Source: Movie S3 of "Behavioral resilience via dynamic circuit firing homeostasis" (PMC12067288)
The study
The authors weaken transmission between motor neurons and body wall muscle in Drosophila larvae, by genetic changes on either side of the synapse, and examine crawling, synaptic transmission and neuron activity in intact animals.

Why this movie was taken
It shows the basic low-magnification recording of transmission in a behaving larva. An intact third-instar larva is held dorsal side up in a narrow PDMS chamber (1 mm wide, 500 µm deep) where it can make crawling movements in place. SynapGCaMP6f, a calcium sensor localized to the postsynaptic density of muscle, brightens when calcium enters through glutamate receptors during transmission. The caption gives abdominal hemisegments A4-A2. Single greyscale widefield view; the gut and other organs can add background autofluorescence. Genotype is not stated for this movie (possibly a control). Methods give 80× and 20 Hz acquisition for this type of imaging; playback speed is not stated. No clock, scale bar or segment labels are seen in the first and last frames; which end is anterior is not marked.

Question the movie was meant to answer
Where and when do synaptic signals appear in these segments, and how does the muscle tissue move in relation to them?

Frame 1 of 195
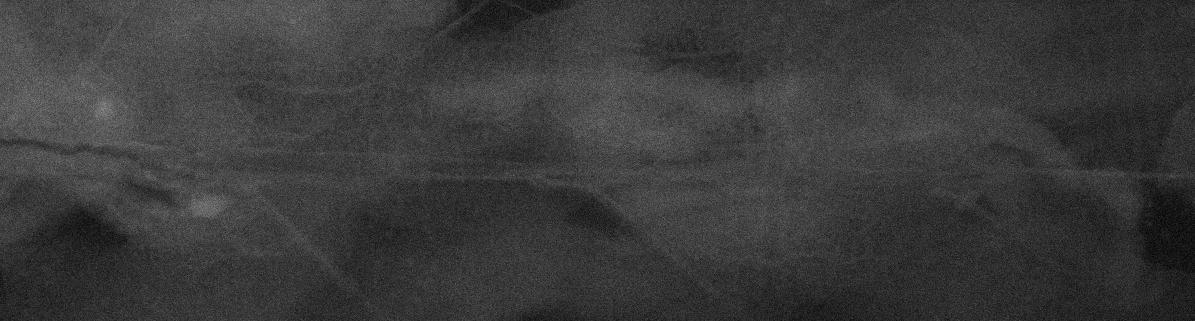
The body wall of this intact larva is a segmentally repeated sheet of muscle fibres, each a single multinucleate cell driven by glutamatergic motor neurons. When a motor neuron fires, its boutons release glutamate, ionotropic receptors in the muscle membrane open, and the resulting depolarization triggers contraction. Some calcium enters through those same receptors, and SynapGCaMP6f, held at the postsynaptic density, reports it as local brightening, so the signal marks transmission rather than shortening itself. In crawling larvae generally, motor activity passes from segment to segment as a wave, tail to head for forward crawling. The recording asks when and where synapses light up across hemisegments A4-A2, and how tissue movement follows.

At present these segments look quiet. No chains of bright boutons stand out on the muscles, only low, diffuse signal that probably combines resting sensor fluorescence with gut and other autofluorescence. Fine straight lines along the body and oblique ones crossing it are probably fibre edges or overlying tissue, and their straightness gives no hint of local bunching. Two small, soft bright patches could be autofluorescent tissue or weakly active terminals; one frame cannot separate these, nor tell whether the larva is at rest or between waves.

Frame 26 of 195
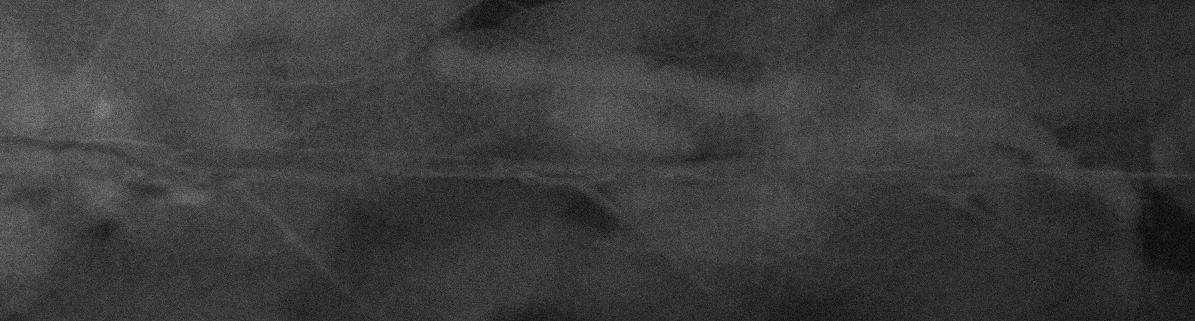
These segments remain synaptically quiet, but muscles of the preceding segment, of which only a strip is visible at one end of the field, are probably becoming active. On one side of the axial line that strip brightens from about frame 4 and levels off near frame 20. It ends at a border that stays nearly in place while the tissue behind it brightens, which fits rising muscle signal better than sliding tissue alone. No bouton chains are resolved there, so this activity is inferred from the glow.

Soft tissue inside the larva also shifts. Beside the strip, a dark gap shrinks, fastest early in the interval, and near mid-field a blurred elongated band drifts sideways and becomes better defined. The moving material is probably gut or fat body, displaced by the gut's own contractions or by hemolymph pressure from active segments. Crawling strides in other recordings include a piston phase, when tail and head advance together (PMC9199175), but nothing here establishes one. The fine axial and oblique lines do not bunch, so the muscles in full view show no clear shortening.

Of the two soft patches noted earlier, one persists and the other fades gradually with the tissue shift, which favours autofluorescence or changing focus over transmission at active terminals.

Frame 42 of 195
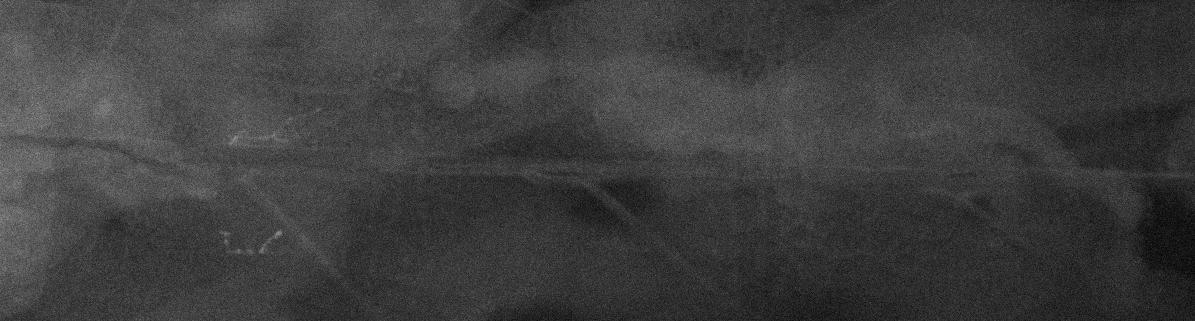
Motor neurons at one end of the field have begun driving their muscles. Two beaded chains light up at the same level along the body, one on each side of the axial line. They are barely detectable at first, jump together in frame 37, and are brighter with more beads by frame 42. The beading and fixed position match bouton-by-bouton calcium entry through glutamate receptors, unlike the diffuse patches noted earlier. Their simultaneous onset suggests shared central drive to two muscles. The rest of the field shows no such chains.

Meanwhile the strip of the preceding segment keeps brightening and its border sharpens without moving, so its muscles were probably active before these ones. This is the order a travelling wave would give, although no synapses are resolved in the strip.

The chains hardly move, so transmission here precedes visible shortening. The internal tissue keeps sliding away from the active end, opening a dark gap around the mid-field oblique line. This shift began before the local synapses lit up, so contraction in the preceding segments is probably pushing the viscera. If this is a wave, the next segment inward should light up next.

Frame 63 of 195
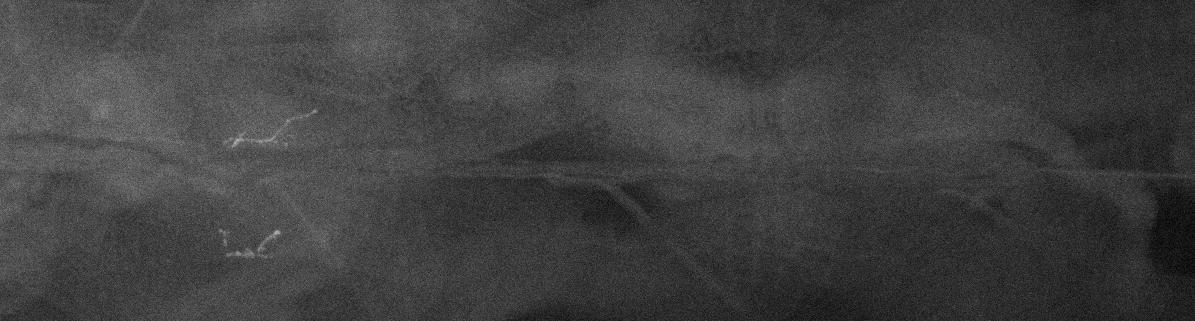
Motor neurons keep driving the same two muscles, and transmission builds in steps. SynapGCaMP6f brightens along both beaded chains, and the far arm of one becomes nearly continuous by frame 63. The chains hold their position and length, so their muscles have not visibly shortened and may still be building tension.

On top of this, a brief volley reaches extra boutons. At frames 50-51 new points appear together beside both chains, including isolated ones away from the main arms, and most fade to near background by about frame 58. The synchrony suggests one shared input firing briefly, perhaps a phasic Is motor neuron, since such a neuron innervates several dorsal muscles in other work (PMC7424871). The lasting chains therefore need continued firing, because signal from the volley decays within several frames.

From about frame 57 the strip of the preceding segment loses its glow in place, as if drive there is ending. The next segment has not lit up, so a travelling wave remains unproven. The tracheal lines slide past the stationary synapses in the same direction, as internal structures displaced by contraction elsewhere would. I would revise my earlier reading of these lines as muscle edges: oblique branches leave the axial line at regular intervals, suggesting a longitudinal tracheal trunk, so their movement does not directly measure muscle shortening.

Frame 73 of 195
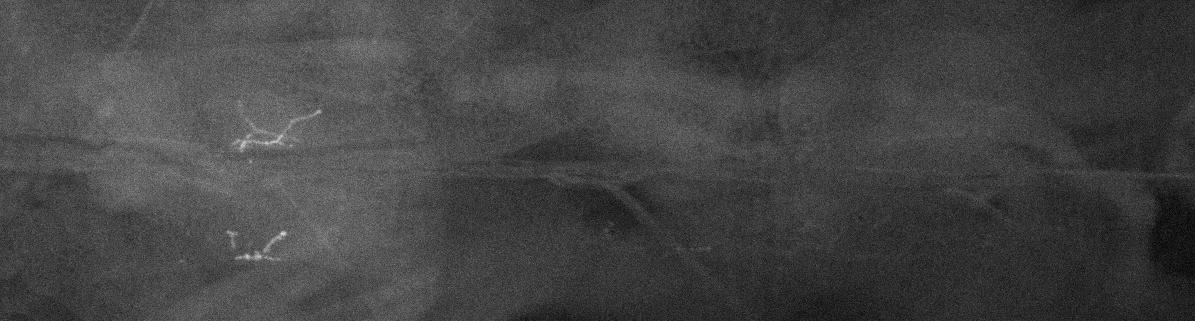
Transmission is spreading within the active segment and probably starting in the next one. The first two chains brighten further, and by about frames 70-73 fine, dimmer branches appear beside one chain's original arm, near where extra boutons flashed around frame 51. An input that fired only briefly then is therefore probably now firing repeatedly, perhaps a second, phasic motor neuron; this movie does not identify it.

By frame 73, faint beads appear about one segment length inward, on one side of the axial line. They are where a travelling wave should arrive next, but they are too dim and new to confirm one. The whole active segment also brightens diffusely up to a sharp transverse edge, probably the segment border where muscles attach. Extrasynaptic sensor or tissue thickening could contribute.

Both chains now shift slightly inward while roughly keeping their length, so their muscles are beginning to be carried along rather than clearly shortening. The mid-field tracheal branch stays nearly still.

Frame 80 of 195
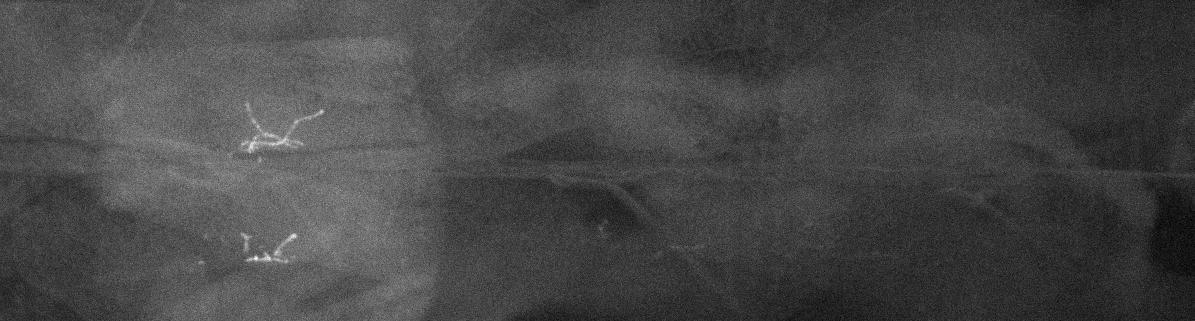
The active segment now appears to be shortening while its motor neurons keep driving it. The beaded chains move inward unevenly: their outer arms and a small outlying spot travel farther than their inner tips, so the terminals are slightly compressed. The segment's inner border barely moves, perhaps drifting slightly toward the chains. This updates my view that the muscles were mainly being carried along, though neighbouring segments may contribute by pushing.

SynapGCaMP6f stays bright along both chains, and the dimmer branches and outlying boutons stay lit, so transmission continues into the shortening phase. The diffuse glow increases and now shows an outer edge as well as the inner one, probably outlining one segment's muscles. Extrasynaptic sensor, out-of-focus synapses and thickening muscle could each contribute, so the glow does not measure transmission alone.

In the next segment the small cluster of beads persists, while the row beside it nearly drops out around frames 75-77 and returns by frame 80. Recruitment there is weak and intermittent, and a travelling wave is still unproven.

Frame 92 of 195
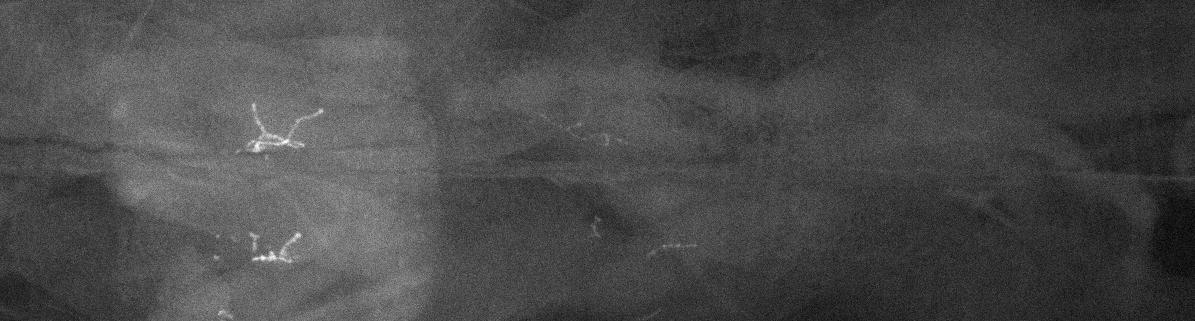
Motor neurons in the next segment inward are now driving muscles on both sides of the axial line, while the first segment stays active. On the side recruited earlier, SynapGCaMP6f resolves progressively into a short curved cluster and a straight row of beads, and a fainter row appears farther lateral by about frame 88. Across the axial line, a branched beaded chain appears abruptly between frames 90 and 92. This sequence now supports a wave passing inward with overlapping segmental activity, though visible synapses have crossed only one border. The two sides start roughly 20 frames apart, unlike the simultaneous first pair, perhaps because their motor neurons reach threshold or release detectable transmitter at different times. The tracheal branch blurs as the beads sharpen, so changing focus may contribute to the gradual brightening, but less plausibly to the sudden new chain.

In the first segment, the outer edge and outer arms keep creeping inward while the inner border stays nearly fixed, supporting continued shortening. A small lateral cluster emerges from about frames 80-82 and strengthens, either newly active or carried into view.

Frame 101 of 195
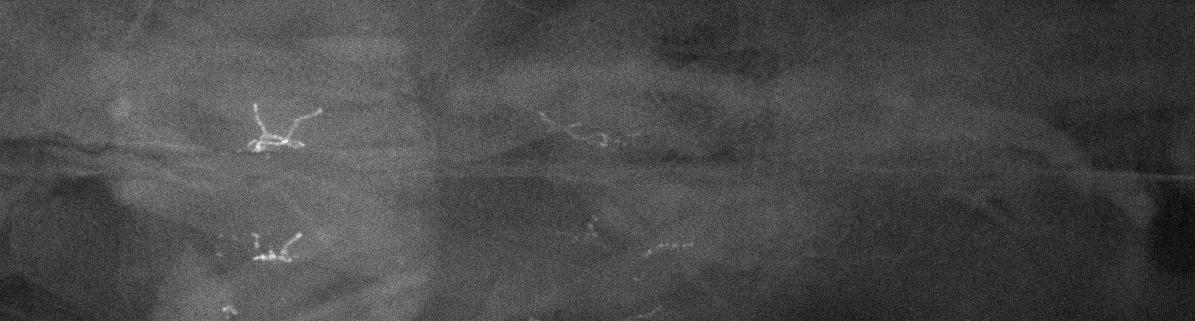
Drive is starting to shift between segments: transmission in the first segment eases slightly while the next segment's motor neurons fire in separate bouts. The chain that appeared across the axial line at frame 92 fades almost completely by about frames 95-98, then relights from frame 99 and is brighter and more extensive by 101. Because it returns in the same place with the tissue nearly still, renewed glutamate release explains this better than changing focus. I would therefore treat its first appearance as a brief flash rather than the start of sustained drive. On the opposite side the beads persist throughout, and more boutons join them by frame 101, so the two sides are coming into fuller activity together.

In the first segment, both chains stay lit but hold position, so shortening has paused, perhaps with the muscles held contracted. The diffuse glow and its inner edge fade, which could reflect falling muscle calcium. The third segment remains silent, so the wave has still crossed only one border.

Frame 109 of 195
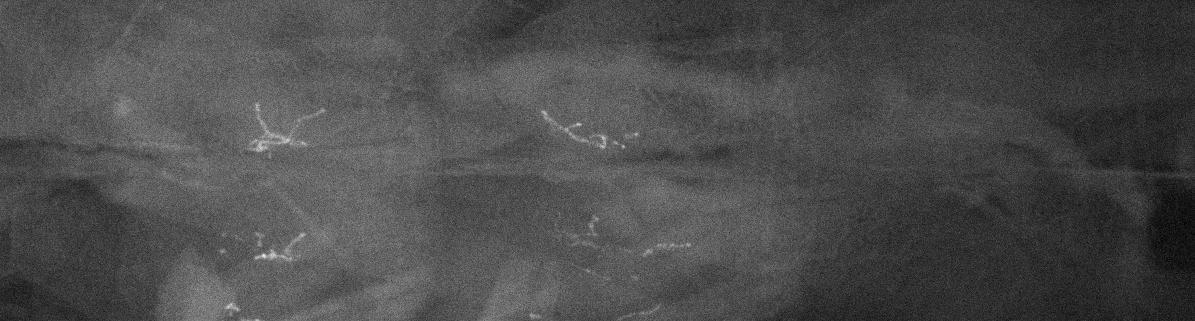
Motor neurons of the second segment have moved from intermittent bouts to sustained, growing drive. On the side that flashed and relit earlier, SynapGCaMP6f no longer drops out. The chain strengthens, most clearly from about frame 106, and by 109 the long arm is nearly continuous and its side branch and terminal beads are distinct. Across the axial line, dim, fine branches fill in between the original cluster and row. At the lateral edge, two parallel fibres running across the body begin to glow, with a bright terminal at their base. Rising firing rates, more release per spike and recruitment of additional inputs could each contribute.

These synapses barely move, so the second segment repeats the first one's order: transmission builds before clear shortening. A diffuse glow is also growing around them, as it did in the first segment.

Drive to the first segment is now clearly falling. Its main chains lose about a fifth to a third of their signal, mostly after frame 106, while staying in almost the same place, and its inner glow edge softens further. Its lateral cluster still strengthens, so shutdown is not uniform. Activity is therefore shifting inward with long overlap. The third segment still shows no beaded chains.

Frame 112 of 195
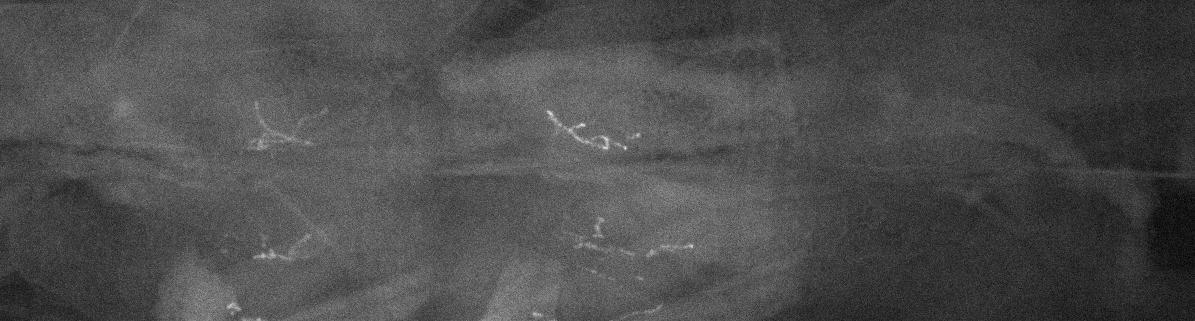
Transmission is winding down in the first segment while the second segment's muscles appear to begin shortening. SynapGCaMP6f dims steadily along all arms of both main first-segment chains at once, while their branches stay sharp, so declining motor neuron firing explains this better than changing focus. A small lateral cluster stays bright, so not all inputs are falling off together.

The second segment's chain remains strong, and the beads across the axial line become clearer. On both sides the outer parts creep inward about twice as far as the inner parts or more, a slight compression like the first segment's at frame 80. Meanwhile the inner tip of the first segment's upper chain shifts inward and its outer end stays put, so that terminal stretches a little. The lower chain shows no consistent stretch. Probably the shortening second segment is starting to pull on muscles that are losing drive, though these shifts are small.

The diffuse glow of the second segment now ends at a clearer inner border. Beyond it, the third segment remains silent.

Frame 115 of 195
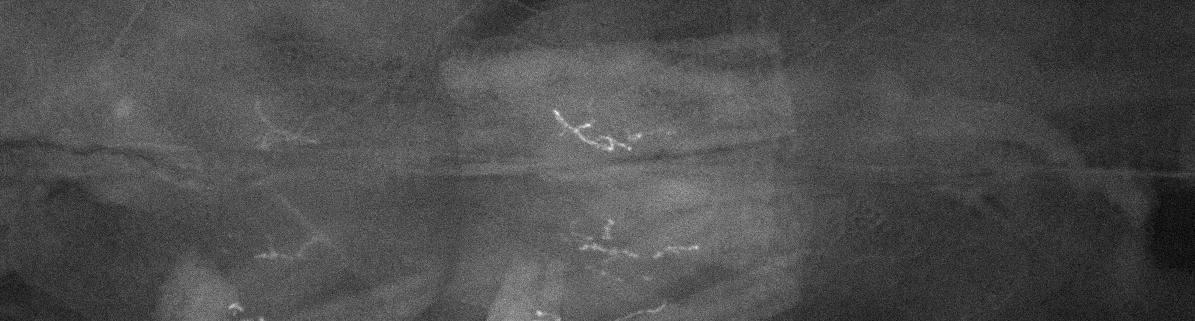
Transmission is nearly over at the first segment's two main terminals, while the second segment is at strong drive and keeps shortening. SynapGCaMP6f fades steadily along both first-segment chains in every frame. This fits motor neurons falling silent, with residual signal decaying as calcium clears and the sensor releases it. The lateral cluster stays brighter, so its input probably outlasts the others.

In the second segment, compression is now visible on both sides of the axial line: the upper chain's outer end advances while its inner tip hardly moves, and across the line the outer cluster travels about twice as far as the inner row. The diffuse glow grows into a block with clear outer and inner borders, probably marking muscle calcium, thickening muscle, or both.

The first segment's upper chain is drawn inward, its inner tip about twice as far as its outer end. This strengthens the idea that relaxing muscle is being stretched by its contracting neighbour. The lower chain gives no clear answer, because different parts move unequally as it fades. No beaded chains are evident in the third segment, so transmission has still crossed one visible border.

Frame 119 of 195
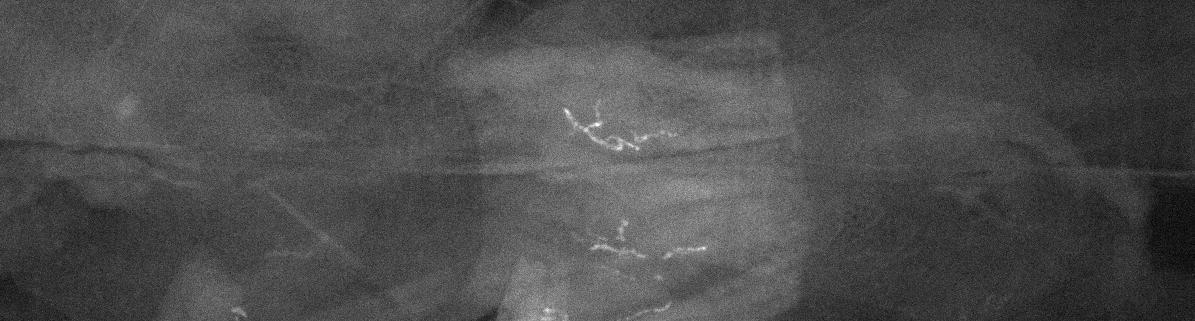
The first segment's two main terminals have all but stopped reporting transmission, while the second segment is still driven and shortening clearly. SynapGCaMP6f sinks through every frame to a faint trace on both first-segment chains, and the lateral cluster, which outlasted them, now dims too, so motor output there is shutting down in stages.

In the second segment, the outer border of the muscle glow moves inward about twice as far as the chains, while the inner border barely shifts. That graded displacement is stronger evidence of real shortening than chain compression alone. The upper chain stays lit and a side branch becomes clearer, so glutamate release continues during contraction.

Recruitment of the third segment is probably beginning at its lateral muscles: a few faint beads appear there from about frame 116, about one segment length beyond the second segment's lateral terminals, while the muscles nearer the axial line still show no convincing chain.

A straight oblique tracheal branch now stands out across the fading lower first-segment chain as the glow around it falls. It could be confused with that chain's inner end, so the upper chain remains the better evidence for stretching.

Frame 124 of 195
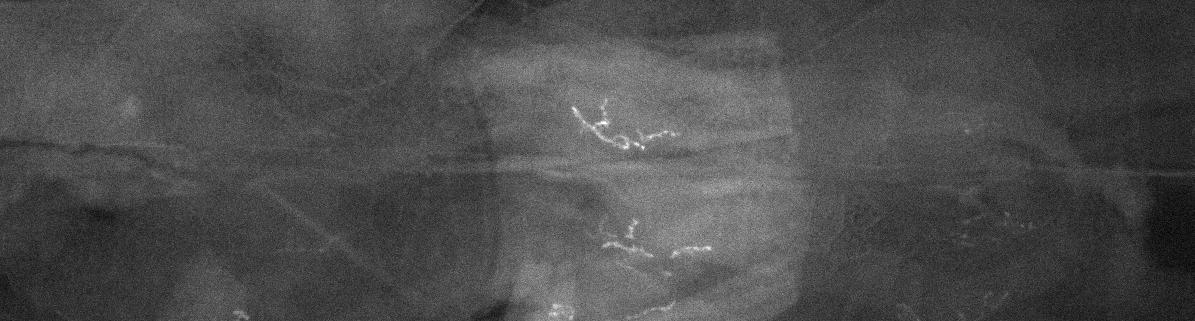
Motor neurons in the third segment are now driving more muscles, so visible transmission has crossed a second border. The faint lateral beads there become clearer, sparse beads appear below the axial line from about frame 120, and a cluster lights across the line at frame 122, all about one segment length beyond the second segment's terminals. This ordered recruitment at corresponding positions makes a travelling wave the best reading. The two sides of the axial line start within two or three frames, unlike the second segment's staggered onset, and the lateral muscles lead here. The still-dim beads probably reflect low firing rates or release at only some boutons.

The second segment stays driven while shortening: its outer border and outer chain ends keep moving inward more than the inner tips, and its inner border hardly shifts. The third segment is thus activated before its neighbour finishes contracting, and shows no clear shortening yet.

In the first segment, only scattered traces remain at the main terminals, and the lateral cluster is still weakly lit.

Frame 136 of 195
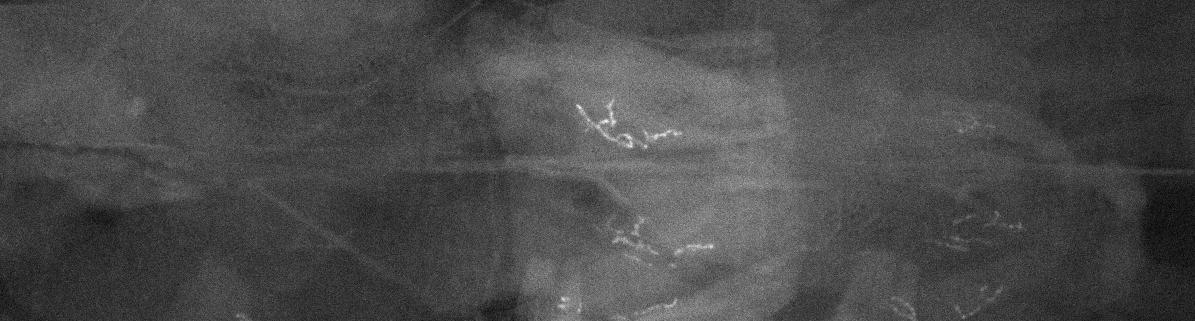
The wave is consolidating in the third segment while the second segment holds near its shortened length. Third-segment motor neurons now drive more terminals: sparse beads fill out into short rows below the axial line, and lateral chains and fibres strengthen. The upper cluster instead fires in bouts: it dims around frames 125-126, returns by 127-128, sinks again near 132 and relights from 133. The second segment's upper chain also started intermittently, so a stuttering start may be a property of this input.

The third-segment terminals drift back toward the second segment by about 2-3% of a segment length as they brighten. Their muscles are therefore not yet shortening and are probably being pulled by the contracted neighbour, whose inner border drifts the same way.

In the second segment, both ends of the chains advance only slightly, so shortening has slowed almost to a plateau. The upper chain remains strongly lit, but the lower chain's main arm dims a little. Its drive may be easing, although a tracheal branch emerging beside it means shifting tissue or focus could contribute. The diffuse glow also falls and its inner edge softens by frame 136, while the synapses are still lit, so the two do not report the same process.

The first segment is nearly silent, with only a weak lateral remnant.

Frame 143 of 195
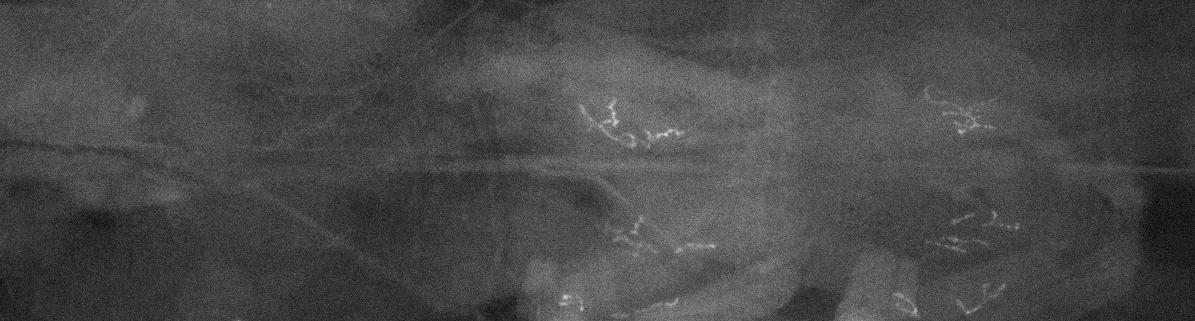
Motor drive is passing from the second segment to the third. In the third segment, SynapGCaMP6f brightens on both sides of the axial line. The upper cluster, weak until about frame 139, gains brighter beads and then a fine new branch on its outer side from about frame 141, so more boutons, or perhaps a second input, are now releasing detectable glutamate. Its paired rows and lateral chains also strengthen, all without clear displacement, so transmission is again building before visible shortening.

In the second segment, the upper chain is now dimming too, along with the lower one, mostly after frame 141. Their branches stay sharp and in place, which favours falling motor neuron output over changing focus. The diffuse glow drops further and both its borders blur, yet the chains do not spread back outward. The muscles therefore seem to hold their shortened length as drive begins to fall, perhaps because tension outlasts transmission or because nothing is stretching them yet.

In the first segment, the lateral remnant is now barely detectable.

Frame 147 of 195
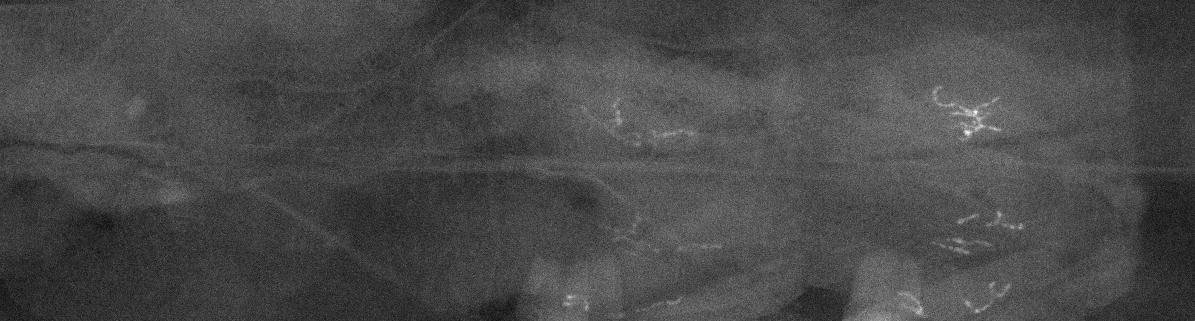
Drive is now tipping decisively into the third segment, and its muscles are probably starting to shorten. Its upper cluster brightens in every frame, most strongly in frames 146 and 147, when the beads where its branches meet become very bright and the outer branches fill in. Bright points at fixed places within the terminal fit higher firing or a newly recruited input. The rows across the axial line brighten less, so the two sides are not driven equally. Diffuse glow builds around the upper cluster and begins to show an inner border, as it did in earlier segments before or during shortening.

All the third segment's terminals have stopped drifting back and now advance with the wave. The outer end of the upper cluster moves a little farther than its inner parts, a first hint of compression, while the rows opposite move almost as a unit.

SynapGCaMP6f in both second-segment chains keeps dimming steadily, consistent with motor neurons falling silent. The upper chain's inner tip is drawn toward the third segment about twice as far as its outer end, so this terminal is stretching slightly.

